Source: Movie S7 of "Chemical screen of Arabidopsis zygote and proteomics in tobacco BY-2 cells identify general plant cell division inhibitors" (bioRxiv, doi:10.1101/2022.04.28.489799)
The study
The authors test small compounds from chemical libraries on dividing plant cells, using Arabidopsis zygotes, tobacco BY-2 cells and other plants, and film cell division with fluorescent markers. One compound is PP2, known in animals as an inhibitor of Src tyrosine kinase.

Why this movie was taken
It is part of the tests in a distantly related plant, the moss Physcomitrium patens. It shows chloronema filaments expressing a microtubule marker and a histone (nuclear) marker. The colours are not stated; green is most likely microtubules (GFP-tubulin) and magenta the histone. Left panel: DMSO (solvent control). Right panel: PP2. The PP2 concentration and the time between adding the compound and the first frame are not given in the text available. Images were taken every 3 min; the printed clock is h:min from the first frame and runs from 00:00 to 09:57 (200 frames). Scale bar 100 µm.

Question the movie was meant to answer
How do microtubules, nuclei and cell division behave over time in moss chloronema cells with PP2 compared with DMSO?

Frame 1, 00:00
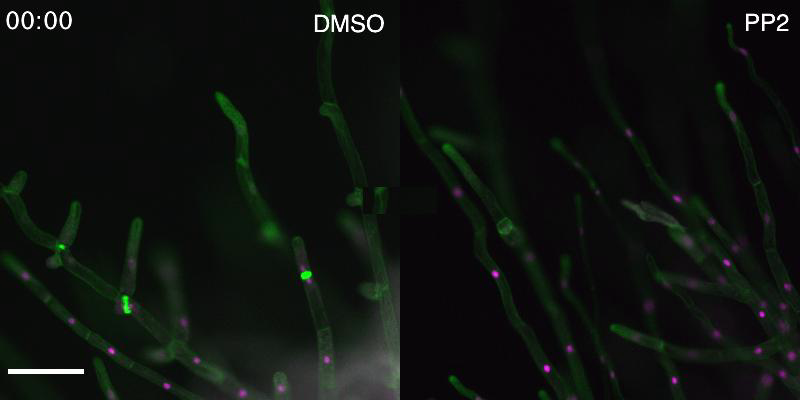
Each moss protonemal filament is a single row of cells. The apical cell elongates by tip growth and divides across its axis, while subapical cells bulge out and divide to form side branches. In interphase, microtubules run through the cytoplasm around one nucleus. At division they form a spindle that separates the chromosomes, then a phragmoplast, which guides vesicles to build the cell plate between the daughter nuclei. In other work, moss protonemal apical cells do this without a preprophase band.

The experiment asks whether PP2 disturbs this cycle. Plants lack canonical Src kinases, so any effect would probably come through another target.

In DMSO, division is already under way. One apical cell holds a compact, intense microtubule array across the filament with histone signal on both sides, as expected of a phragmoplast after chromosome separation. A similar array lies at the base of a side branch, with histone signal in a small neighbouring bulge on one side and in the parent cell on the other. The parent cell is therefore probably cutting off this bulge, since the existing branch has its own nucleus. A smaller bright spot at another branch may be a third division.

In PP2, most cells in focus show single, compact nuclei and diffuse tubulin, consistent with interphase; no comparable division array is visible. A few nuclei lie in pairs, which could be neighbouring cells, overlapping filaments or cells with two nuclei. One frame cannot show whether PP2 causes these differences, since division is asynchronous and the prior exposure is unknown.

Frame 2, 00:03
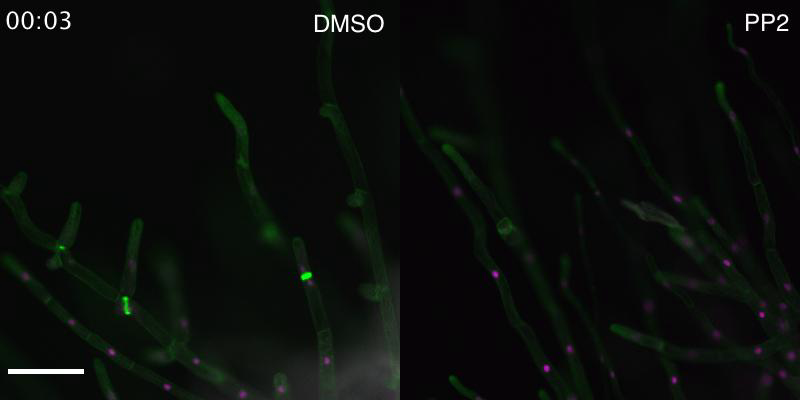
In the DMSO apical cell, the phragmoplast is maturing. Its microtubule array has shortened along the filament axis and become a flatter disc reaching nearly across the cell, still between the two histone-labelled daughter chromatin masses. This supports the earlier reading of cytokinesis rather than a spindle. Overlapping microtubules are probably shortening on either side of the division plane while vesicles fuse there into a cell plate, although neither vesicles nor plate is labelled. The histone signal looks weaker, but the whole field is dimmer, so this is not evidence of chromatin decondensation.

At the base of the side branch, the second array is a narrower band with its strongest tubulin signal toward the ends. That fits a phragmoplast losing microtubules at its centre as its edge moves outward, but the change is small.

PP2 cells keep single compact nuclei and diffuse tubulin, with no visible mitotic entry. Three minutes is too short to infer a block.

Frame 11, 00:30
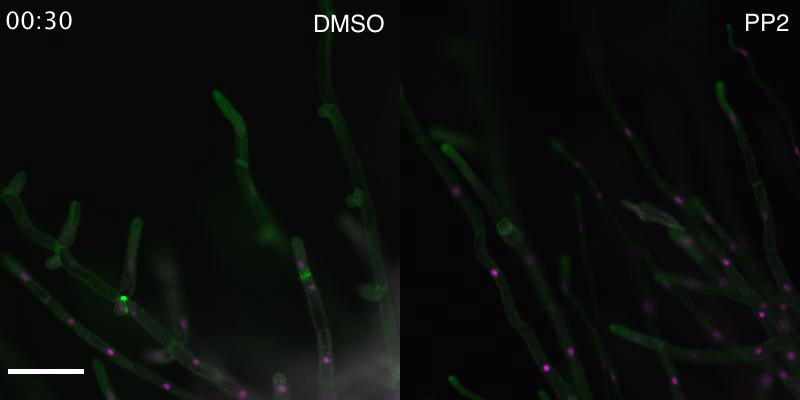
The DMSO apical cell is finishing cytokinesis. Its phragmoplast stays across the whole cell but loses more than half of its tubulin signal, leaving by 00:30 a weaker, broad band between two daughter nuclei that have moved further apart. This fits microtubules disassembling as the plate behind them is completed. The daughter chromatin is now more distinct on either side, probably as nuclei re-form, though plate attachment is not labelled.

The array at the branch base is finishing unevenly: the end next to the branch base stays intense while the rest thins to a narrow band, suggesting that the plate has reached one wall before the other. The daughter nuclei flank the array, one in the bulge and one in the parent cell, which supports the reading that the parent is cutting off this bulge. The third, smaller spot has faded.

PP2 cells show no mitotic entry, but half an hour remains short for asynchronous cells.

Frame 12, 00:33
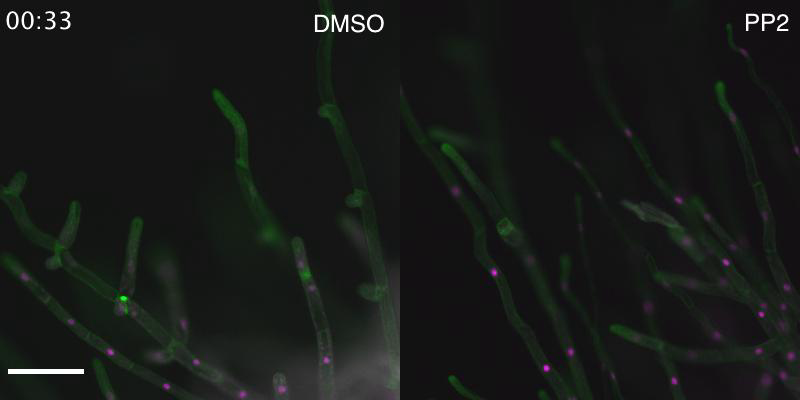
In DMSO, the apical cell continues to take apart the last of its phragmoplast. The tubulin band between the daughter nuclei is softer, having lost roughly a fifth of its signal above background in these three minutes. This loss is real: the whole field is briefly brighter by an even amount, which adds background without hiding the decline. The rate matches the preceding minutes, so this is steady disassembly rather than a sudden step. The remaining microtubules probably mark where the plate is still joining the side wall, or tubulin not yet redistributed to interphase arrays. The daughter nuclei stay about the same distance apart.

At the branch base, the second array hardly changes. Its intense end persists beside a thin tubulin band along the rest of the plane, which supports the reading that this plate reaches one wall first.

PP2 cells keep compact nuclei and diffuse tubulin, with no visible division.

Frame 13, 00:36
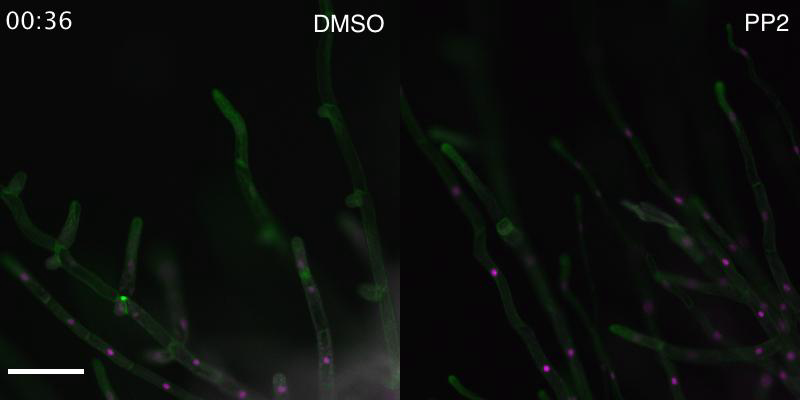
The DMSO cells are still in late cytokinesis. At the branch base, the phragmoplast remnant stays concentrated at one end of the division plane, next to the parent filament's wall, and a thin tubulin line still runs along the rest of the plane. One histone-labelled nucleus lies in the small bulge and the other in the parent cell, which supports the reading that the plate is cutting off this bulge. The persistent spot probably marks the last edge of the plate still being built, though plate fusion with the wall is not labelled.

In the apical cell, the residual tubulin patch between the daughter nuclei loses a further sixth or so of its signal above background. The field returns to its usual brightness here, but cells elsewhere keep their contrast, so phragmoplast disassembly is continuing at the same pace.

PP2 cells keep compact nuclei, with no spindle or phragmoplast visible.

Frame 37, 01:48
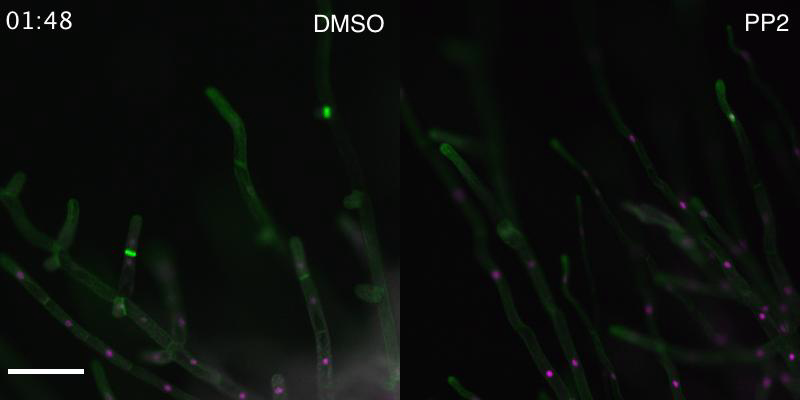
Two more DMSO cells go through division. In the side branch's apical cell, tubulin gathers around the nucleus by 01:00 and forms a compact, spindle-like array by 01:12. Histone signal lies on both sides by 01:24, and the array then flattens into a phragmoplast about 7 µm thick that spans the cell (about 14 µm) by 01:48. A bulge on another filament assembles a similar array, now aligned with the parent's side wall, as expected if the plate will cut off a branch. Cytoplasmic tubulin signal falls in both cells, probably as interphase microtubules supply the mitotic arrays.

The earlier branch-base array is largely gone by 00:48. In the first apical cell, the leftover patch resolves into a narrow tubulin line at the probable new cross wall.

With PP2, a cell near one filament tip now concentrates tubulin over brightened, compact histone signal, suggesting early mitosis or a spindle. PP2 therefore probably does not prevent all mitotic entry; whether this cell completes division is still open. A tubulin spot in an out-of-focus tip from about 01:00 to 01:33 may be another division. In a third tip cell, the upper of two nuclei has moved nearly 20 µm toward the tip since about 00:20 while the lower one stays back, so the pair is now about 65 µm apart.

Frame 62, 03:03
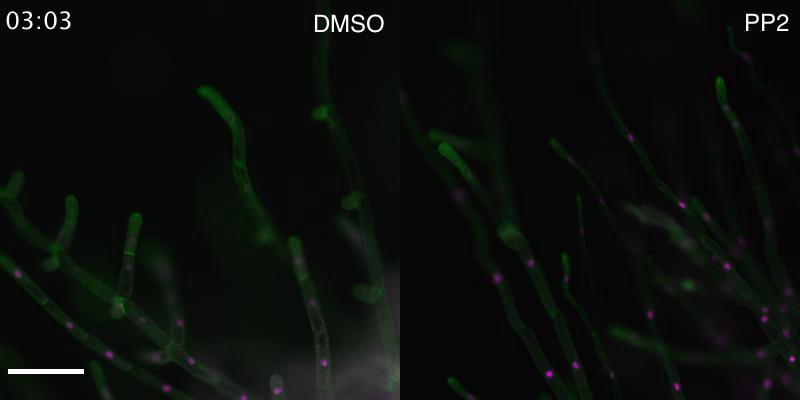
The PP2 cell near the filament tip separates its chromosomes but does not build a normal phragmoplast. Its spindle-like array is bright at 01:57–02:00, and by 02:03 histone signal lies at both ends, so anaphase occurs. In DMSO the array between daughter chromatin then flattens and widens. Here it rounds into a body roughly 8 µm across and 8 µm long, lengthens along the cell instead of across it by 02:21–02:27, and disperses by about 02:33. No flat disc forms and no tubulin line is left between the two daughter nuclei. The cell is narrow, so a small plate cannot be excluded, but cytokinesis probably fails or stays incomplete. Tubulin also brightens in an out-of-focus PP2 cell by 02:51–03:03, possibly another mitotic entry.

Two DMSO cells finish cytokinesis. In the side branch's apical cell, the phragmoplast spans the cell until it fades sharply by 02:12, and a narrow tubulin line then appears between the daughter nuclei, probably at the new cross wall. The bulging cell's array lengthens along the parent's side wall, becomes brightest at its ends by 02:12, and is largely gone by 02:39, as expected of a plate cutting off the branch. Tubulin signal then returns in both cells, probably as interphase arrays reassemble.

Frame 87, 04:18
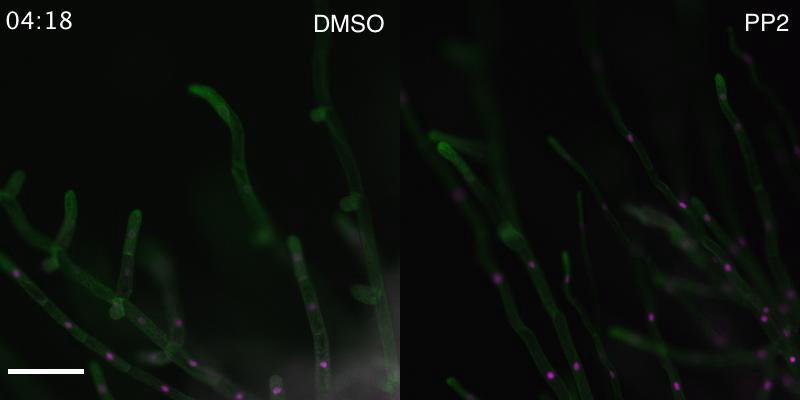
Further PP2 cells divide without leaving the marks of a finished wall. In one apical cell, tubulin gathers partway back from the tip by 03:15 and condenses into an intense array by 03:27, while the surrounding cytoplasm dims, as expected if interphase microtubules supply a spindle. The array rounds up at 03:39–03:45, swells to about 12 µm in both directions with brighter edges by 03:54, and breaks up by about 04:06. It reaches about the cell's width, so it could be an obliquely seen phragmoplast, but it never flattens and leaves no tubulin line. Its daughter chromatin is too faint to follow. In the out-of-focus PP2 cell, faint histone signal lies on both sides of the tubulin spot before it disperses by about 03:42, so chromosomes probably separate there too.

In the first PP2 divider, the two nuclei move to about 45 µm apart, the upper one toward the tip. Nothing resembling a cross wall appears between them.

DMSO cells start no visible division. The side branch's and first apical cell's daughter nuclei drift apart on either side of a tubulin line, which weakens but remains in the side branch. The curved filament's tip advances roughly 13 µm.

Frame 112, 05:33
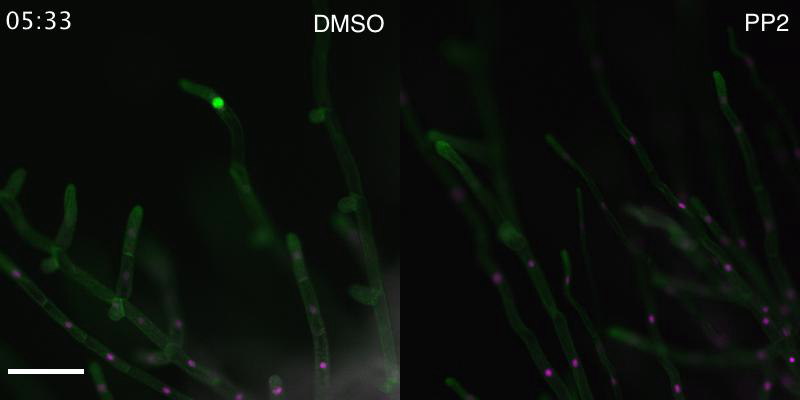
The apical cell of the curved DMSO filament, still extending its tip, enters division. Its tubulin is spread along the cytoplasm until about 04:42, and by 04:54 it is perhaps concentrating behind the tip. By 05:09 it has condensed into a compact array elongated along the cell axis, as expected of a spindle that will separate chromosomes lengthwise. The cytoplasm on both sides dims, again consistent with interphase microtubules being taken apart to supply it. The array is broader at 05:21 and rounded by 05:33. That probably marks the change from spindle to early phragmoplast, but this cell's histone signal is too weak to confirm chromosome separation. The tubulin line at the side branch's probable new wall persists.

In PP2, no new division is visible, but one tip cell's two nuclei start to come together. The lower nucleus, which had stayed behind, moves tipward from about 04:30, and the gap shrinks from nearly 60 to about 35 µm. Nuclei separated by a cross wall could not keep approaching like this, so the two may share one cytoplasm, perhaps after a division that failed before filming. The first PP2 divider's nuclei stay about 45 µm apart. In-focus PP2 tips advance only a few micrometres, but so do most DMSO tips; the curved filament is the exception.

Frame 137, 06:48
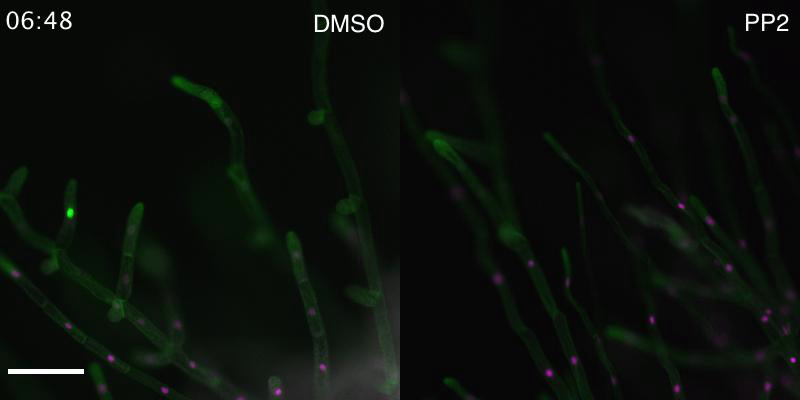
A PP2 tip cell brings its two nuclei together. The lower nucleus travels tipward along the filament, closing a gap of about 35 µm at 05:33 to about 20 µm at 06:00, and by about 06:15 the two histone signals meet. They then form one brighter body whose total histone signal is close to the sum of the two, with no tubulin line crossed on the way. The nuclei therefore shared one undivided cell. Their membranes are not labelled, so fusion is probable but overlap remains possible. In the first PP2 divider, the lower daughter nucleus also starts moving toward its sister from about 06:00, the reverse of the separation seen in DMSO.

The curved DMSO filament's apical cell completes most of cytokinesis. Its rounded tubulin array opens into a ring with a dark centre by 05:45–05:57 and breaks up by 06:12. This is probably a phragmoplast seen obliquely, losing microtubules where the plate has formed while its rim moves outward. A faint nucleus becomes visible behind the division site, and tubulin refills the tip side as the tip advances about 12 µm. A short DMSO side branch enters division: its tubulin converges by 06:24 and forms a compact array along the cell axis by 06:36–06:48, consistent with a spindle. Chromosome separation is not yet resolved.

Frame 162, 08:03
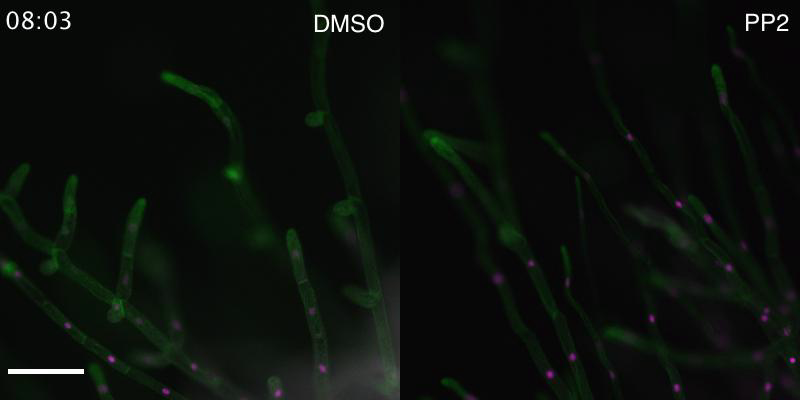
The first PP2 divider's daughter nuclei reunite. The lower nucleus moves tipward at roughly 15–20 µm per hour, closing from about 33 µm at 06:48 to 19 µm at 07:30, touching its sister by about 07:48 and forming a single histone-labelled body by 08:03. These nuclei separated at about 02:03, so nearly six hours after anaphase no complete cross wall stands between them. This shows that cytokinesis failed in this cell. In other work, moss cells that fail cytokinesis likewise become multinucleate and can become polyploid (PMC6433463). The out-of-focus PP2 divider's nuclei also begin to draw together late in this interval. No new PP2 mitosis is visible.

The short DMSO side branch completes most of cytokinesis in about an hour. Faint histone signal flanks its array by about 06:54–07:00. The array spans the cell as a disc by 07:12, is brightest at the ends by 07:24–07:39, and has largely gone by 07:51, as expected of a phragmoplast expanding to the walls. A second DMSO cell, partly out of view, forms an array over its chromatin by 07:12, and histone signal then appears on both sides. In the curved filament, tubulin concentrates at a subapical bulge from 07:39 and is compact by 08:03, probably starting a branch-forming division, while the tip advances about 15 µm.

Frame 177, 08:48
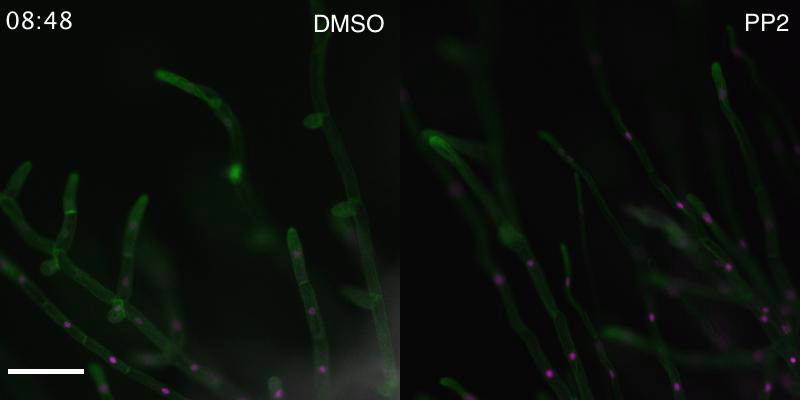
A third PP2 cell probably draws its nuclei back together. In the out-of-focus cell that divided near 03:12, the daughter nucleus farther from the tip, still about 35 µm from its sister at 07:54, moves up to it by about 08:30, and histone signal strengthens where they meet. A nucleus of a crossing filament overlaps this spot, so the merger is less certain than the two clearer cases, which each now hold one compact histone-labelled body. PP2 cells start no new division.

In the curved DMSO filament, the bulging subapical cell proceeds through its branch-forming division. Its tubulin tightens into a bright body lying toward the bulge by 08:18–08:24, probably the spindle, then lengthens along the parent's axis from about 11 to 16 µm by 08:48. That fits an early phragmoplast building a plate that will cut off the bulge. Faint histone signal on the bulge side is probably one set of daughter chromatin; the other is not resolved. The apical cell meanwhile extends about 9 µm.

In the short side branch, a sharp tubulin line appears across the cell by 08:18 and persists, probably microtubules along the new cross wall. The partly hidden cell loses its tubulin concentration by about 08:18, and its nearer nucleus moves roughly 9 µm from the division site, consistent with cytokinesis ending.

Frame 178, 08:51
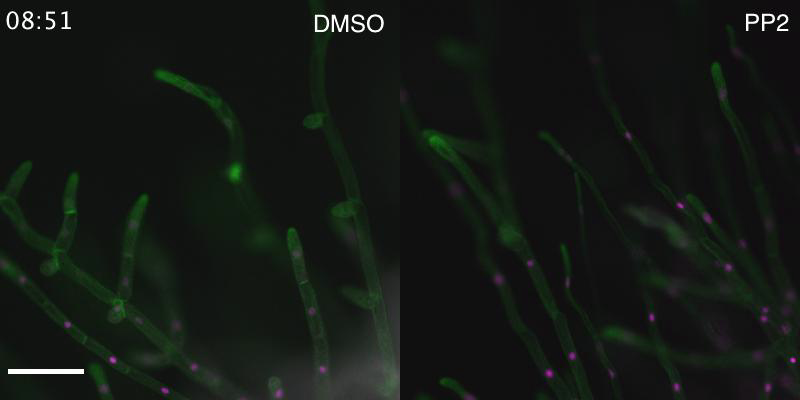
The bulging subapical cell of the curved DMSO filament is still in its branch-forming division, with little progress in three minutes. Its tubulin array stays compact and elongated along the parent's axis, about as long as at 08:48. This fits the early phragmoplast reading, but expansion toward the walls is not yet visible, and the second set of daughter chromatin remains unresolved. The array stands out slightly less, but the background is brighter across the DMSO field, so this is not evidence of microtubule loss.

Elsewhere in DMSO, the narrow tubulin lines at the probable cross walls persist and the nuclei hold their positions, consistent with cells that have finished cytokinesis and returned to interphase.

PP2 cells keep compact nuclei and diffuse tubulin, with no new spindle or phragmoplast. So short an interval adds nothing to the comparison of division frequency.

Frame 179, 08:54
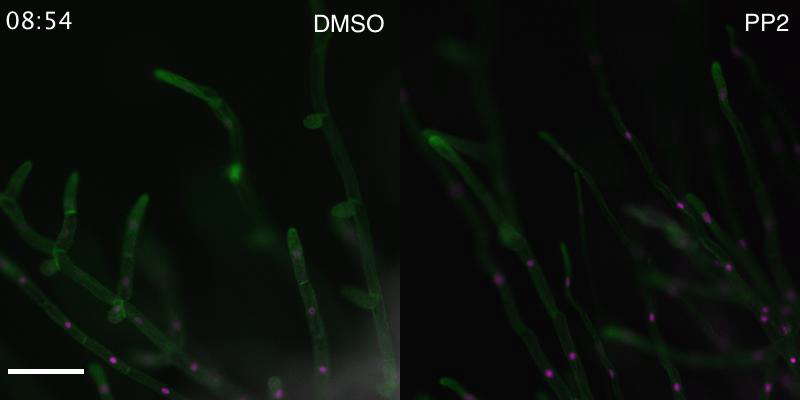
The bulging subapical cell of the curved DMSO filament remains in its branch-forming division without a clear change of stage. Its tubulin array is still compact and elongated along the parent's axis, with no bright-edged form, which leaves it as a probable early phragmoplast. It is slightly dimmer. Most of the visible dimming is the field returning to its usual brightness, but about a tenth of the array's signal above background is lost, in line with a slow decline since about 08:27, so microtubules are probably starting to disassemble.

In the DMSO filament with a narrow tubulin line between two nuclei, the nucleus behind the line shows histone signal as a small ring around a dark centre, in both frames. The centre is probably the nucleolus, which contains little histone-labelled chromatin, so this cell has most likely rebuilt an interphase nucleus. This supports the view that the line marks a completed cross wall.

PP2 cells keep their compact nuclei in place and assemble no visible division array, so the comparison is unchanged.

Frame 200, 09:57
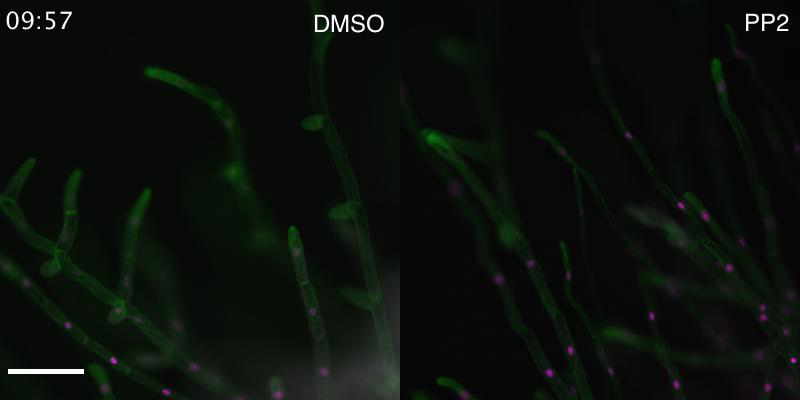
The bulging subapical cell of the curved DMSO filament dismantles its division array. The tubulin lengthens along the parent's axis to about 20 µm by 09:03–09:15, fades steadily, and is a weak, diffuse patch by 09:39–09:57. About an hour separates the probable spindle from this loss, similar to earlier DMSO divisions, so the cell is probably ending cytokinesis. Faint histone signal now lies in the parent cell as well as the bulge, probably the second daughter nucleus, but a new wall is not resolved. The filament's tip advances roughly 13 µm, so the apical cell keeps growing while the cell behind it divides. The tubulin line across the short side branch persists but weakens, perhaps as cross-wall microtubules are remodelled.

In PP2, the reunited nuclei stay together and act as single bodies. In the first divider the merged body moves about 10 µm toward the advancing tip, and the other clear case shifts several micrometres the same way. Failed cytokinesis has therefore not stopped tip growth or nuclear positioning, though neither cell enters another mitosis by 09:57. PP2 arrays were seen only before about 04:10, while DMSO cells divided later too, so fewer entries are possible, but few cells are followed. The clearer difference is what follows chromosome separation: daughters walled apart in DMSO, nuclei coming back together in PP2.

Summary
Moss protonemal filaments grow from their tips and add cells by dividing the apical cell across its axis, while subapical cells bulge and divide to form branches. In DMSO, both types of division ran throughout. An apical cell and a bulging cell at a branch base were in cytokinesis at 00:00. Other cells followed at about 01:00–02:39, 04:54–06:12, 06:24–07:51 and 06:54–08:18, and a subapical bulge at 07:39–09:24. In the best-resolved cells, cytoplasmic tubulin dimmed as a spindle-like array condensed. A phragmoplast then flattened and spread to the walls (about 7 by 14 µm) and vanished as tubulin refilled the daughters. Daughter nuclei drifted apart on either side of a lasting tubulin line.

With PP2, arrays formed at about 01:48–02:30 and 03:15–04:06, and in two out-of-focus cells (01:00–01:33, 02:51–03:42). In the best-resolved cell, chromosomes separated at 02:03, but the array stayed rounded and dispersed without a disc or line. Its daughter nuclei moved about 45 µm apart, then came back together and formed one body by 08:03. A neighbouring cell that already held two nuclei did the same at about 06:15, and a third, out of focus, probably did by about 08:30.

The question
The movie answers largely. DMSO cells pass from spindle through phragmoplast to daughter nuclei kept apart (00:00–00:36, 01:00–02:39, 04:54–08:18). PP2 cells still enter mitosis and separate chromosomes (02:03, about 03:12), but cytokinesis fails: no clear disc-shaped phragmoplast or new wall line forms, cells become binucleate, and their nuclei reunite and probably fuse (06:15, 08:03, about 08:30). Intense arrays also lasted less long, about 33–42 min in three PP2 divisions against 51–69 min in four in DMSO. The simplest reading is a defect in building or expanding the phragmoplast after anaphase. A companion movie of the same study supports it: class II kinesin-12 marks the phragmoplast midzone in DMSO but not with PP2. This movie reports neither the molecular target nor the cell plate. I saw no PP2 mitosis after 04:10, but one field per treatment, few cells and unknown prior exposure cannot show that entry is reduced.

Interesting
1. PP2 nuclei first separate widely, then reunite hours later, nearly six in the cell followed from anaphase. Merged histone signal in the clearest pair is close to the sum of both nuclei. This may be nuclear fusion, making a cell of doubled ploidy, and cytoskeletal motors that position the nucleus may bring the pair together. Confidence is high for reunion, moderate for fusion and low for the motor. Label the nuclear envelope, measure DNA content, and wash PP2 out to see whether such cells divide again.

2. The DMSO branch-base phragmoplast finished unevenly, leaving a bright remnant at one end (00:30–00:36). The plate may reach one wall first, as in polarized cytokinesis in other vacuolated plant cells. Confidence is moderate, since a tilted plate could look similar. Image in three dimensions with a cell-plate dye such as FM4-64.

3. A narrow tubulin line appeared across DMSO cells after the phragmoplast faded (side branch by about 02:45, short branch by 08:18) and weakened over hours; no such line followed the two in-focus PP2 divisions. Microtubules may reassemble along a new wall, which would make the line a sign of completed cytokinesis. Confidence is moderate for the line and low for its cause, because cytoplasm beside the wall could contribute. Compare free cytosolic fluorescent protein and test brief oryzalin treatment. PP2 tips kept growing 20–30 µm meanwhile, so growth does not require the wall.

